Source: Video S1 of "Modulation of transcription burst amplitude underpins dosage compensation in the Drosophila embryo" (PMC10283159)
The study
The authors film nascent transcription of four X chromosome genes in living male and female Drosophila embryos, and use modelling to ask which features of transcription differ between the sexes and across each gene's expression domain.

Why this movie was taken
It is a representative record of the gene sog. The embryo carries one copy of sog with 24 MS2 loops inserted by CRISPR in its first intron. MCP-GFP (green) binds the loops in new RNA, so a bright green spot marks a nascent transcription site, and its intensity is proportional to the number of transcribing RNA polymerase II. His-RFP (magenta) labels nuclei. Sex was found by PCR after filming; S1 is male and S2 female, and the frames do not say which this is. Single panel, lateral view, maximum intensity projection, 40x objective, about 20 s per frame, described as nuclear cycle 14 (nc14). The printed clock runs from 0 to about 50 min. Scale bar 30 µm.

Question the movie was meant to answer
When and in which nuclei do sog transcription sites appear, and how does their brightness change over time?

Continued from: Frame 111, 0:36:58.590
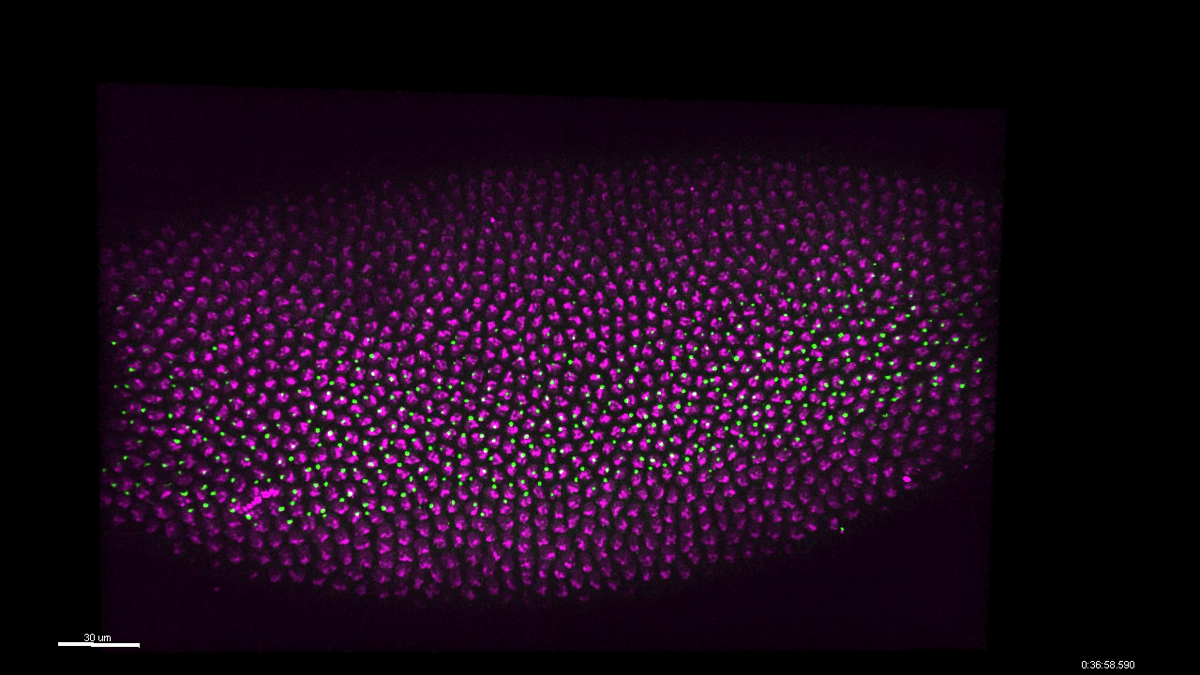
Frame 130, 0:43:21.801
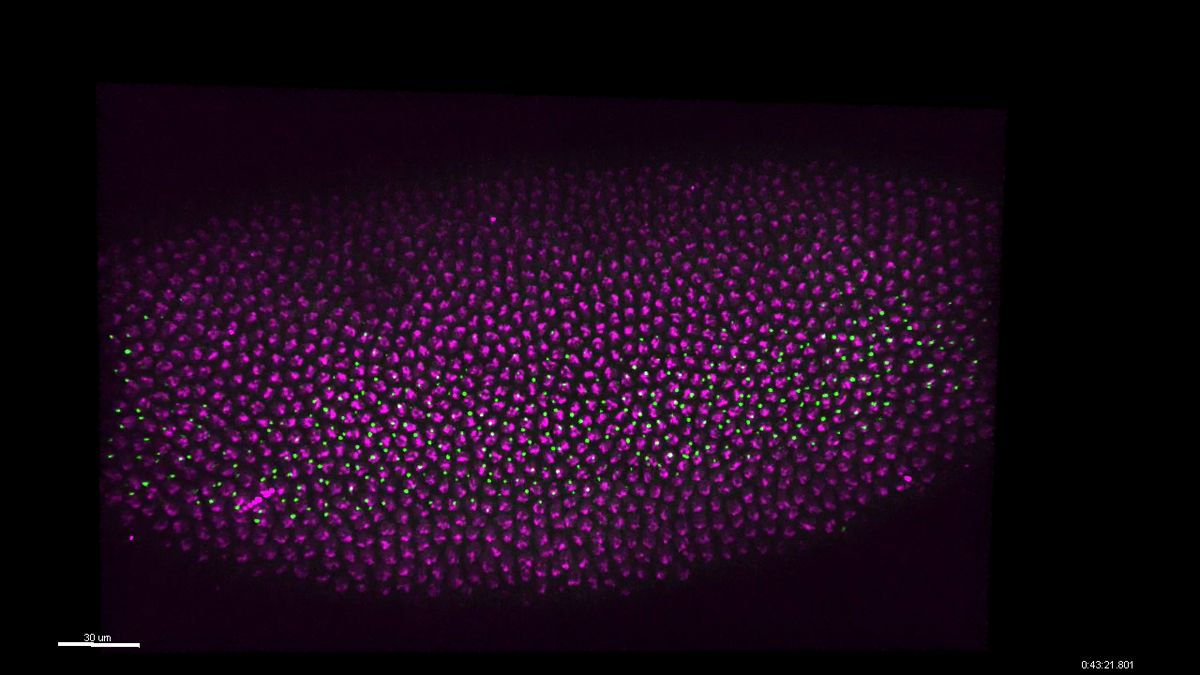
Sog weakens further across the whole band while its dorsal margin keeps retreating. Over six minutes the margin moves ventrally by about another row, and most sites still active in the two rows beyond it go dark in the middle and toward the right-hand end. Inside the band, surviving MCP-GFP spots lose about a fifth of their brightness, continuing the decline already under way in both dorsal and ventral rows, and more nuclei have no detectable site. Average polymerase occupancy is therefore probably falling, through less frequent loading or longer inactive periods.

Many bright sites persist beside dark nuclei, so the remaining activity is uneven between neighbours; at the left-hand end the gaps are largest. Bleaching or greater depth may contribute, as dorsal His-RFP also dims, but uniform bleaching alone would not produce this patchiness. The ventral border stays nearly fixed, consistent with stable Snail repression.

Nuclei keep their arrangement with clumped, uncondensed chromatin. All rows drift together by only about 1 µm toward the dorsal side, and no ventral folding or flow of one row past another is visible, so the decline occurs before any clear gastrulation movement in this view.

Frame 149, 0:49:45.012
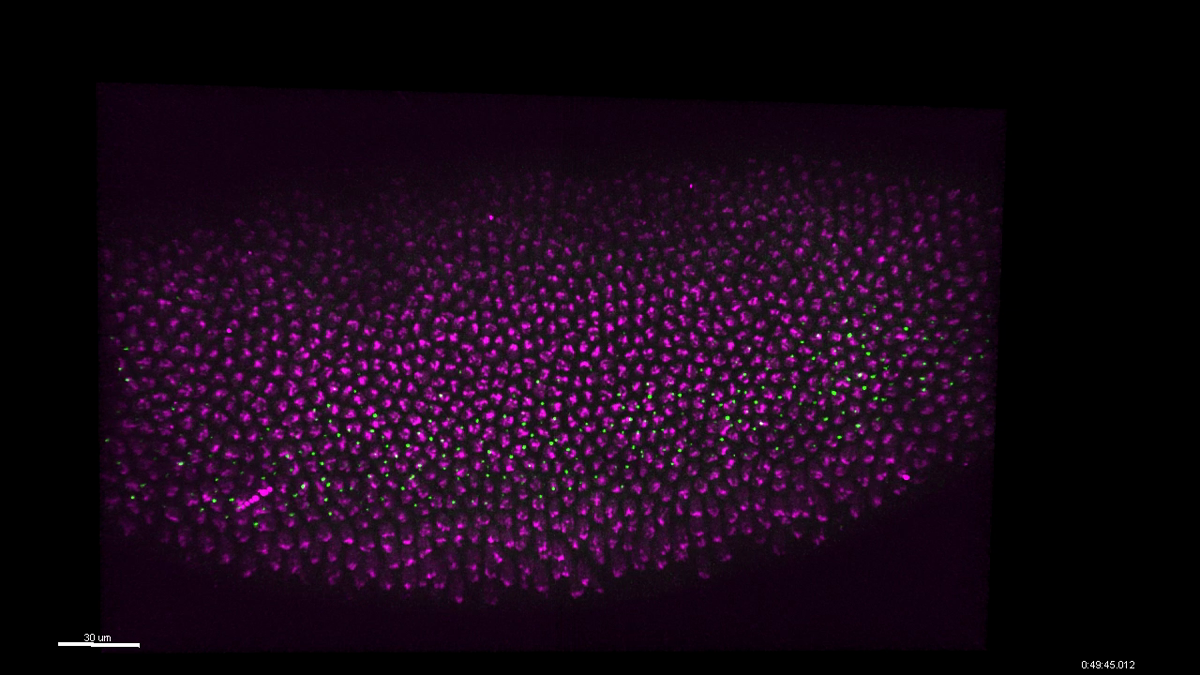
The embryo is winding sog down while its most ventral nuclei begin to move. Over six minutes the dorsal margin retreats by about two more rows, and sites more than four rows above the ventral limit largely disappear. In the rows next to that limit most nuclei outside the left-hand end still carry a detectable site, but the MCP-GFP spots have shrunk by about a third, with dark neighbours scattered among them. Middle-flank nuclei stay readily visible in His-RFP, so greater depth is unlikely to explain the loss there, although MCP-GFP bleaching may contribute. Polymerase loading is probably failing gene by gene as activation wanes or repression grows.

Below the sog limit the silent nuclei change behaviour. From about 46:40 they move ventrally, by about 4 µm in the lowest tracked rows and progressively less toward the band, whose middle stays still. They look more stretched along the dorsoventral direction, and their lower edge becomes ragged. These are the presumptive mesoderm if the Snail interpretation is right, so this is probably the first pull of gastrulation; a graded shift is not expected from oblique viewing or whole-embryo drift. No furrow is visible. Dorsal nuclei dim further, so silence there is less certain.

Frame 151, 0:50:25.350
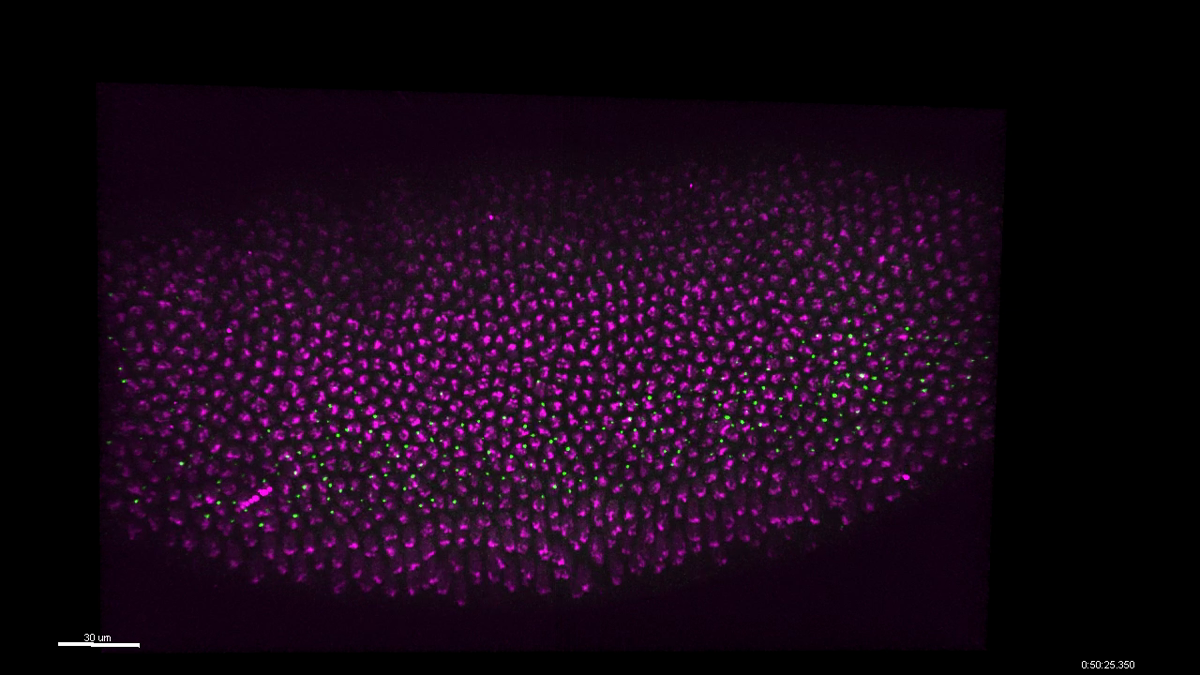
The embryo appears to be in the first minutes of gastrulation: its most ventral visible nuclei continue moving toward the ventral side while most of the sog band stays nearly still. In the 40 s, nuclei in the ventral rows shift typically 1–2 µm in the same direction, a few by about 2.5 µm, and they look more stretched along the dorsoventral axis. The shift shrinks to under half a micrometre in the first sog-expressing rows and to nothing farther up. Some nuclei at the curved edge fade or pass out of view. This steady, graded movement strengthens the suggestion of a mechanical pull, since drift of the whole embryo would carry the flank nuclei along too, and oblique viewing alone would not move them. In other embryos, Snail and Twist drive apical myosin contraction in the mesoderm, which draws neighbouring cells toward the midline; that is probably happening just out of view, although no furrow is visible.

Sog itself hardly changes over so short a time. Most surviving MCP-GFP spots persist in the same nuclei with only small brightness differences, so the decline continues over minutes. The ventral limit of sog still separates active flank nuclei from the silent, moving ones, as expected for the mesoderm boundary.

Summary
The embryo clears *sog* nascent RNA in mitosis, restarts the gene on nc14 entry, then narrows its domain from both sides. At 0 min, condensed nuclei still carry spots from nc13. Mitotic waves from both ends of the view meet by about 2 min, and the daughters are nearly all dark at 3 min. As chromatin reopens, MCP-GFP spots return from about 6.5 min, first at the end that divided first. By 11 min they mark most nuclei of a flank band, and they brighten mainly until about 15 min, as polymerases fill each gene. From about 11 to 24 min the ventral border sharpens, probably through Snail repression. From about 24 min the dorsal side retreats and keeps retreating to the end, probably as Dorsal input becomes insufficient or repressors gain. Sites throughout the band also dim steadily from about 20 min, fastest dorsally, leaving a narrow ventrolateral band of weak spots at 50 min. From about 46:40 the most ventral nuclei stretch and move ventrally, probably as gastrulation begins. Nuclei never condense again, so mitosis does not cause this late decline.

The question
The movie answers this clearly for timing and place, and partly for brightness. Nc14 spots are absent at 3 min, first appear near 6.5 min, and are widespread by 11 min. At 17:48 one spot marks most nuclei in a broad flank band, while dorsal rows are dark and the ventral border is still sharpening. By 36:58 the band is narrower, and by 50:25 it is only about five or six rows of weak spots, patchiest at the left-hand end. Site brightness rises, peaks at about 15–19 min, then falls: the typical detected spot keeps about 70% of its peak at 30 min, 55% at 37 min and 30% at 50 min. Background MCP-GFP in silent nuclei falls by only about a third, so bleaching is unlikely to explain it all. Depth and display saturation prevent exact polymerase counts, and the central gap obscures onset there. One embryo of unstated sex says nothing about dosage compensation.

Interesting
1. Nascent RNA persists at condensed chromosomes at 0 min and fades by over half within 80 s in nuclei that have not yet divided. Polymerases may be cleared late in mitotic entry, or RNA released slowly. The fading before anaphase is clear; the mechanism is uncertain. Tagging the 5′ and 3′ ends with different loops would distinguish completed from aborted transcripts.

2. *Sog* fails earliest toward the left-hand end. At 49:45 fewer than half the nuclei in the three rows next to the ventral limit are active there, against about 60–80% elsewhere. The right-hand end, which divided and restarted first, keeps sites about as long as the middle, so the roughly one-minute mitotic offset does not set shutdown time. Anterior–posterior inputs might shorten activity at the left, or tilt might reduce detection there. I am moderately sure of the pattern in this embryo. Aligned recordings from several embryos, with Dorsal and Snail levels measured, would test it.

3. From about 46:40, silent nuclei below the *sog* band stretch and move ventrally, by several micrometres in the lowest rows, while most of the band barely moves. The *sog* limit may mark a mechanical boundary beside the contracting mesoderm, although the shift fades gradually across it. The movement is clear, but its cause is unconfirmed. Filming myosin and membranes with *sog*-MS2, in normal and *snail* or *twist* mutant embryos, would test it.

